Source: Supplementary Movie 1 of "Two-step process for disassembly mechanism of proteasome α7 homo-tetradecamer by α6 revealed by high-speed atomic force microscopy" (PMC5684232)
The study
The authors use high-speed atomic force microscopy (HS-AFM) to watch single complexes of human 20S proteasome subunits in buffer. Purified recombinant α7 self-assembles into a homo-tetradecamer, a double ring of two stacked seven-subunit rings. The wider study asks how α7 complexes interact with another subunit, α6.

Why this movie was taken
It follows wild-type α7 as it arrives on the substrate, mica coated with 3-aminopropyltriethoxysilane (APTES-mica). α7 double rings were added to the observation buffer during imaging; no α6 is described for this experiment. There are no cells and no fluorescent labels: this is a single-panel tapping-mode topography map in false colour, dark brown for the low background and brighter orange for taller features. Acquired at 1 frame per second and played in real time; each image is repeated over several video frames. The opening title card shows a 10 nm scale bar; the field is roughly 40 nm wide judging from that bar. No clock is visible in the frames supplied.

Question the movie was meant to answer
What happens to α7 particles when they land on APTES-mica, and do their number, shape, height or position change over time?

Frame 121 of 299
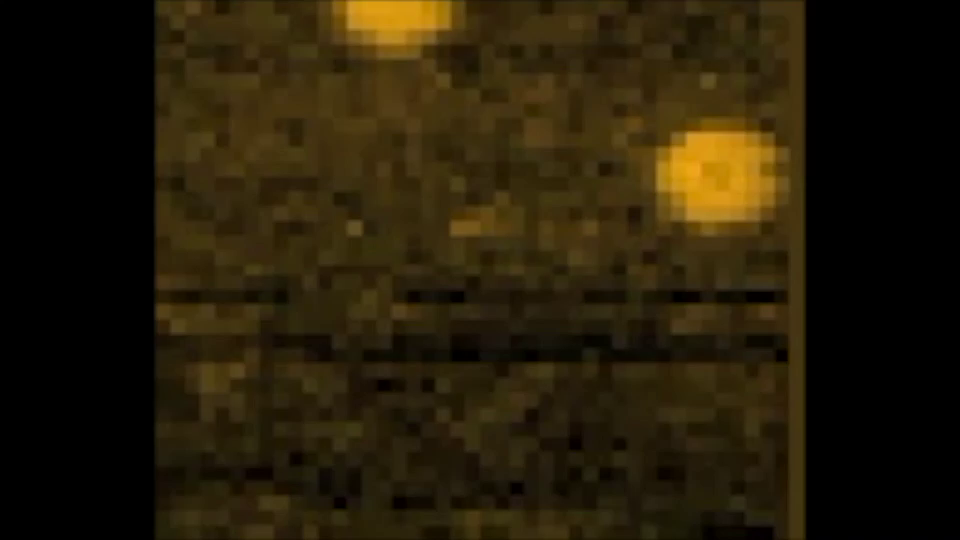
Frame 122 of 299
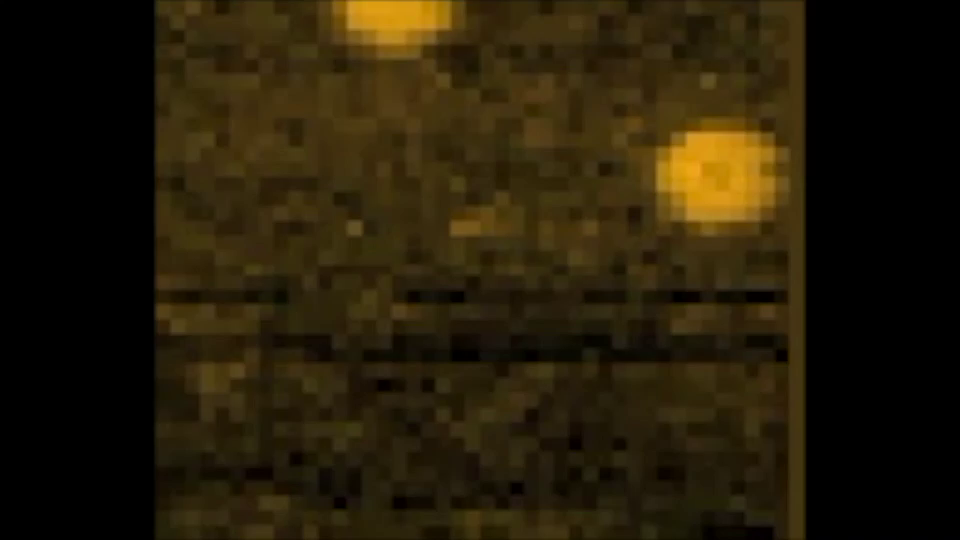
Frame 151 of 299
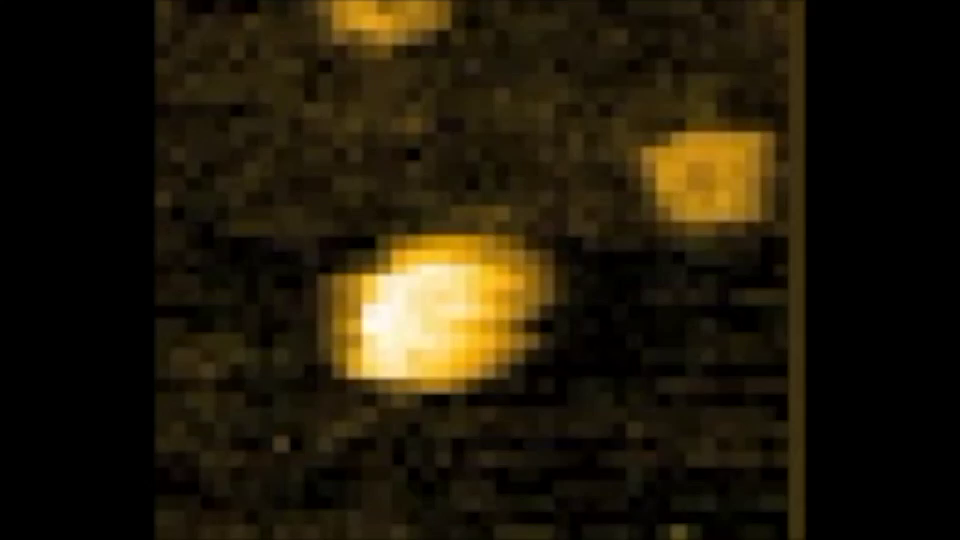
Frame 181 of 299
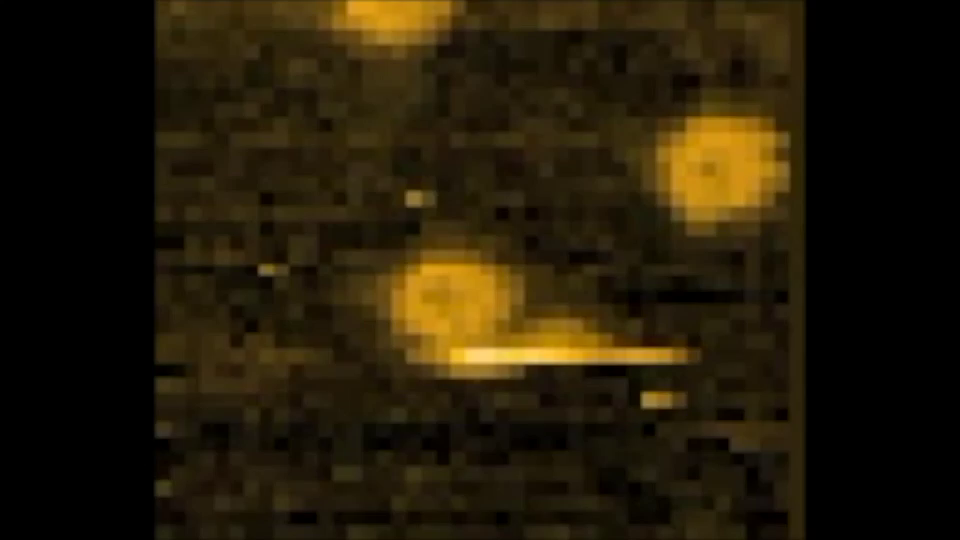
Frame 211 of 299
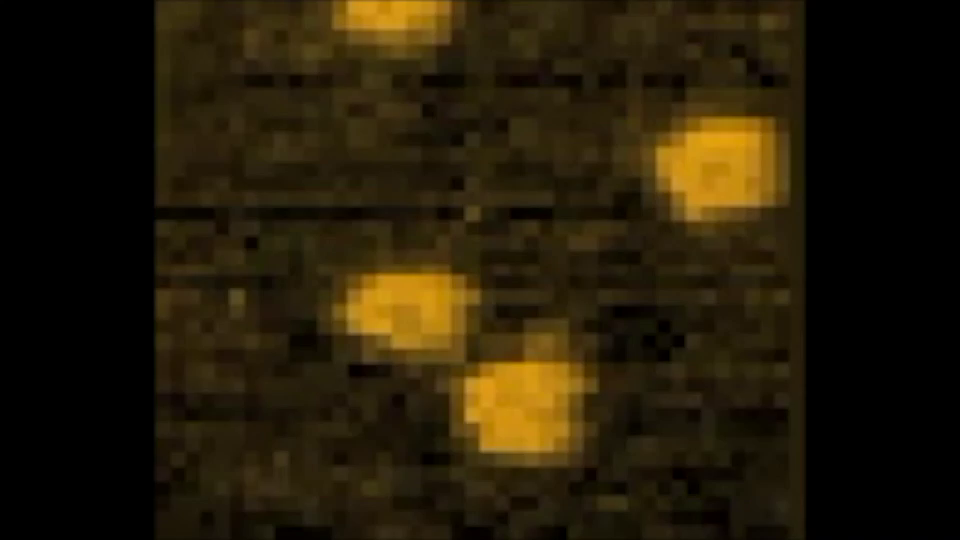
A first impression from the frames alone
One tall arriving α7 complex gives way to two resident-like rings within about two scans, and both stay on the surface. Seen: bare substrate at frame 121, one tall particle at 151, a ring-sized particle plus the edge of a second at 181, and two low particles from 211 that last to 272. Known: α7 double rings in solution show no detectable ring exchange over 14 h (PMC4677347), so separation within seconds is very fast by comparison. Inference: amine contacts, tip force or both replace or break the ring-to-ring contacts while each seven-subunit ring holds together. Splitting is the headline of the title card. The retention of the second ring right beside the first is the less expected part.

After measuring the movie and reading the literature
One landing double ring becomes two surface rings
In the one landing filmed, a double-ring protein settles on a sticky surface and is replaced within one to two one-second scans by two half-height rings lying side by side, as the authors themselves reported and plotted; what pulled the rings apart was not tested.

What is not tested comes first. This is one landing in one movie, with no raw heights and no variation of tip force, and the moment of breakage falls between scans. The cause therefore cannot be settled here.

Human α7 forms a stack of two seven-membered rings. The file holds seven scans after the title, a second apart. The landing spot is bare, then a tall particle appears beside a ring already resident in the field. Its height is 1.8 to 2.5 times the resident's, depending on the assumed colour table. One scan later a low ring lies there with the upper edge of a second. From frame 211 two low particles match the resident and keep a constant spacing of about ten native pixels. The published profiles read about 9.5 nm for the tall particle and about 4.4 nm for each ring, close to the simulated stack and single ring.

The observation is confirmed. That one stack gave both rings is the simplest account, at about 0.85, but it is inferred. One measurement does not help it: the tall particle's summed signal is 2.0 to 2.6 times that of the pair. Tip broadening pushes in that direction, but I did not model its size.

On cause, the paper's counts show that the surface matters: 79% single rings on APTES-mica, n = 263, and double rings rising from 21% there to 67% on bare mica. Cross-linked stacks survive on APTES-mica. The tip may contribute. In the middle scan a streak crosses both rings, and the place where ring 2 later sits is empty below it (17.9 against background 23.1, then 137.5). Ring 1 also shifts about three pixels while the resident does not. Ring 1 was low before the streak line, so that line did not open the stack, but earlier tip passes remain possible.

The contrast with fourteen hours without ring exchange is weak, because that experiment measures partner swapping in solution. The authors discuss it together with tip disturbance and transient dissociation. Movie 6 shows rings parting and re-stacking on a surface, and later cryo-EM found open stacks.

The source paper states this event, times it and explains it, and Figure 1i arrows both retained rings. Nothing biological is left as new. One caution remains: the movie and figure scale bars disagree by about 1.5 times for the same scans, and the figure's fits the printed profiles better. The finding is sound but ordinary, and scores low.

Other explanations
1. Tip force is the main cause (about 0.25; this splits the cause, not the event). For: streak and missing lower part of ring 2; the authors attribute complete dissociation on bare mica to tip disturbance. Against: ring 1 already low in the lines before the streak, which rules out the streak line but not earlier passes; stated force a few tens of pN; ring fractions change with the surface.
2. Ring 2 is an independent arrival and the upper ring left (about 0.1). For: ring 2 is first complete in 225, double rings were being added, n = 1, and a single ring landing cannot be excluded. Against: ring 2's edge is beside ring 1 one scan after the tall particle; no other arrival in this field in seven scans.
3. The tall particle was two stacked or neighbouring objects rather than one native double ring (about 0.03). For: footprint is elongated, and half-maximum area is 68-86 px against 40-46 for the resident. Against: printed height 9.5 nm is near the simulated 9 nm, and Figure S1 predicts a broader outline for the taller stack.
4. Display rescaling of an unchanged particle (about 0.01). Against: count goes from one to two with resident green steady at 136-156 across resident particles.
The contrast with 14 h without ring exchange is weak: that is partner swapping in solution.

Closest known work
Nearest: PMC5684232 (source, opened): same event, scans and conclusion; nothing biological is left as new. PMC4677347 (opened, passages): no detectable ring exchange in solution for 14 h; differs because it is not adsorption. PMC6539845 (opened, passages): mutant single heptamer about 4 nm high by AFM, and single rings presumed to come from disruption of double-ring oligomers on mica; differs in that no landing is followed in time. PMC8123668 (opened, passages): cryo-EM finds loosened, dislocated and open α7 stacks in solution; no surface splitting. PMC3192978 (SANS original): could not be opened.

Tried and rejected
Against or uninformative: (a) Summed signal is not conserved: the tall particle exceeds the later pair by 2.0-2.6 times under three colour tables. Tip broadening of taller objects (Figure S1) works in this direction, but I did not model whether it accounts for all of it, so conservation is not shown. (b) A sharp lower cut-off of the tall particle, which would show the tip breaking it mid-scan: falls overlap those of intact rings, so it tells nothing. (c) Resident and new rings also show ragged or shifted edges in some scans, so small shape changes were not interpreted. (d) Automatic two-body counting: uninformative in Movie 5 because it counts a neighbour; in Movie 6 it finds the split at frame 180, seen by eye and re-stacked by 193; in Movie 9 it flags three frames near 679-709, two bodies by eye at 699. (e) 'Half height' from my own colours: range 1.84-2.45, so the exact value comes from the paper's profiles.

